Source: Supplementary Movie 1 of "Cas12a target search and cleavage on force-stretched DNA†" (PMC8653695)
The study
The authors hold single λ-DNA molecules in optical tweezers with confocal fluorescence and test how Cas12a, an RNA-guided DNA-cutting enzyme, finds and cuts its target, and how DNA tension affects this. It is an in vitro assay; there are no cells.

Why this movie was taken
It is the low-force (5 pN) condition. One λ-DNA molecule, stretched to about its contour length (about 16 µm), is tethered between two optically trapped polystyrene beads (about 4.9 µm), the large round objects at left and right. It is incubated with 250 nM Cas12a carrying a Cy3-labelled guide RNA (green in this movie) that matches one site at 33.5 kb on the DNA. The buffer contains Ca2+, which prevents cleavage. No DNA stain is mentioned, so the DNA itself is not expected to be visible. Single panel, repeated 2D confocal scan; the file opens with a title card. Frame interval and scale bar are not given.

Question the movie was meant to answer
Where between the beads do labelled Cas12a complexes appear, and how does the position of each behave over time?

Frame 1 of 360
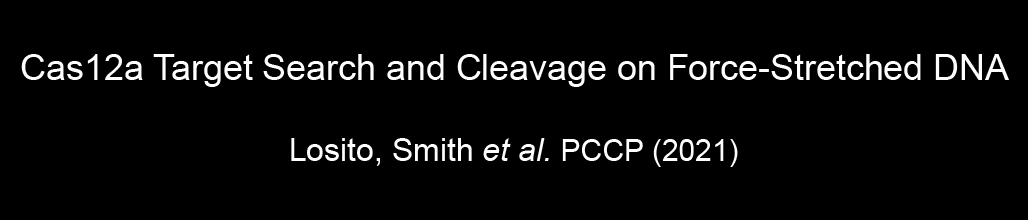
The system is a single λ-DNA molecule, 48.5 kb of duplex held between two trapped beads, and the Cas12a–guide RNA complexes that search it. In other work, Cas12a lands from solution, preferentially where PAMs are dense, and then diffuses along the duplex through loose, intermittent contact (PMC6050341), checking for a T-rich PAM. At a PAM it begins to unwind the duplex so the guide can pair with one strand. A full match forms a stable R-loop, which normally licenses the single RuvC nuclease site to cut both strands. Here Ca2+ replaces the catalytic support of Mg2+, so a complex should be able to bind without severing the tether.

At 5 pN the DNA is pulled nearly straight but lies far below the roughly 65 pN overstretching transition, so it should remain ordinary duplex. The Cy3 on the guide reports the RNA-loaded complex, not DNA or cleavage. The matching site lies about 69% along the molecule, so target-bound complexes should hold a fixed position about 5 µm from one bead; which bead depends on tether orientation. Searching complexes should instead move or bind briefly elsewhere.

This frame is only the title card, so binding, movement and even the tether's state cannot yet be judged.

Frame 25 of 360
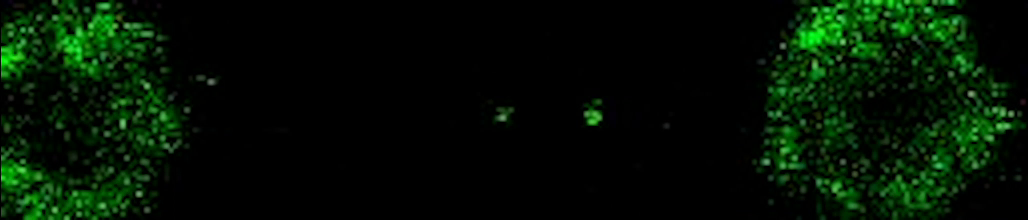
Two Cas12a–guide RNA complexes, or small groups of them, now appear bound to the DNA: two compact Cy3 signals lie on the axis between the beads, where the unstained tether should run. Measured between the bead edges, the brighter lies about 70% of the way from the left bead, close to the 69% predicted for the matching site, so it is probably target-bound by an R-loop. If so, the left bead holds the DNA end from which the 33.5 kb is counted.

The dimmer signal, at about 55%, fits the target in neither orientation. It is probably an off-target complex, perhaps held at a PAM by partial guide pairing, or one caught while searching. One scan cannot separate these, nor show that either complex stays put.

The beads also carry Cy3 signal, strongest around their rims, probably from complexes adsorbed nonspecifically. A weak speck near the left bead lies off the axis, so it is not evidence of DNA binding.

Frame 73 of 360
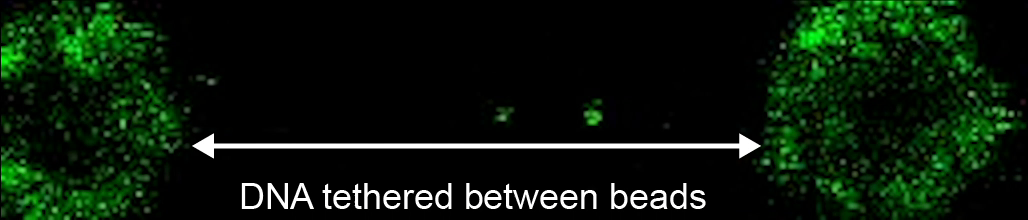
Nothing can be concluded yet about how long either Cas12a complex stays bound. Both Cy3 signals are unchanged, but so is the random speckle on the beads, which should differ between separate scans. The movie is therefore probably holding one scan while labels are added, so this apparent stillness is not evidence of a stable R-loop, nor of a stalled search at the dimmer, off-target position.

The authors' labels do confirm that the DNA spans the gap between the facing bead edges, the same span used for the earlier position estimates. Against it, the brighter complex still sits near 70% and the dimmer near 55%, so the target assignment for the brighter one stands on position alone. The test will come with fresh scans: a complex locked by full guide pairing should hold its place, while one that is weakly bound may slide or dissociate.

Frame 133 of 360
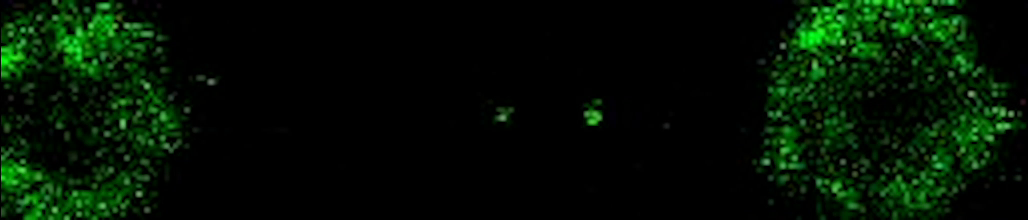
The Cas12a complexes still cannot be followed through time: both Cy3 signals and the random speckle on the beads match the previous frame, so the movie is almost certainly still holding the same scan. This stillness says nothing about residence time, sliding or dissociation.

The authors' label, shown just before this frame, gives the tension in this scan as 5 pN. Standard polymer models of duplex DNA put it at about 94% of contour length at this force and stretched evenly, so distance along the gap should convert almost directly to sequence. The two complexes, about 15% of the gap apart, would then be separated by roughly 7 kb, or a little over 2 µm if the gap has the length the model predicts. That is far beyond optical blur, so they cannot both occupy the 33.5 kb site. If the brighter one is on target, the dimmer one is near 26 kb, where it would be held only by partial guide pairing or nonspecific contact, or caught in passing while it searches.

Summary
Cas12a carrying a Cy3-labelled guide searches duplex λ-DNA at 5 pN in Ca2+, which should allow binding without cutting. Frames 25 to 216 hold one scan while labels are added, so their stillness carries no information. In it one complex lies about 70% of the way from the left bead and a dimmer one at about 55%. The authors label them on-target and off-target. Fresh scans run from frame 218 to 311, with no stated interval. Throughout them the first complex stays fixed, scattering by only about 0.1% of the gap, so the DNA itself is not shifting. The other wanders back and forth along the DNA axis, between about 43% of the gap and the edge of the target-bound signal, changing position by about 3.5% of the gap (root mean square, about 1.7 kb) per scan with no net drift. This is one-dimensional diffusion, as the authors label it; other work finds that Cas12a searches this way through loose, intermittent contact (PMC6050341). The two signals merge briefly at frames 244–245 and at 304, then separate each time. The mobile signal is last seen at frame 308, and only the target-bound one remains in frames 309–311. The closing title card follows.

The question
Where: two persistent complexes lie on the tether. The fixed one, at 70%, matches the 33.5 kb target at 69% if the left bead holds the sequence's zero end; orientation was not independently shown. The mobile one covers roughly 21 to 32 kb. An extra on-axis signal appears at about 44% in frame 227 and 33% in frame 228, then is gone, so it is probably another complex making a brief contact.

How they behave: the position on target is occupied in every scan, as expected for a stable R-loop, though pairing itself is not reported. The mobile complex diffuses for about 90 scans and then disappears. In frames 309–311 the target signal averages no brighter than before, so the mobile complex does not appear to have joined it there. Dissociation is likely, but bleaching or blinking could look the same, and three scans cannot separate them. No release of the target-bound complex or break of the tether is seen. Absolute diffusion rates and dwell times cannot be given without the scan interval.

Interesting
First, the mobile complex reaches the target-bound one at least twice and is never seen beyond it. The occupied R-loop may act as a roadblock, and it would in any case leave the newcomer no free target. In other work searching Cas12a often passes its target site (PMC6050341). One trajectory gives low confidence. Compare crossing frequency on tethers with the target empty and with it filled by a dark complex.

Second, its range stops near 21 kb on the other side, where nothing labelled blocks it. If the orientation is right, that is close to where λ's GC-rich arm gives way to more AT-rich sequence with more T-rich PAMs, and PAM density correlates with where Cas12a lands (PMC6050341). However, a random walk with the observed step size and a barrier at the target would stay within this range by chance in nearly one run in five, so confidence is very low. Map many trajectories on oriented tethers.

Third, the mobile signal brightens about 1.8-fold over the fresh scans while the target signal stays steady and bead signal falls by about a quarter, so stronger illumination is not the cause. By the end the two complexes are about equally bright, so the early difference is no evidence of several complexes on target. Less motion during a scan, a change in the dye's surroundings or a second complex joining the mobile one could explain the rise; steps did not shrink over time, which argues against the first. Confidence is low. Count bleaching steps and use fast line scans.

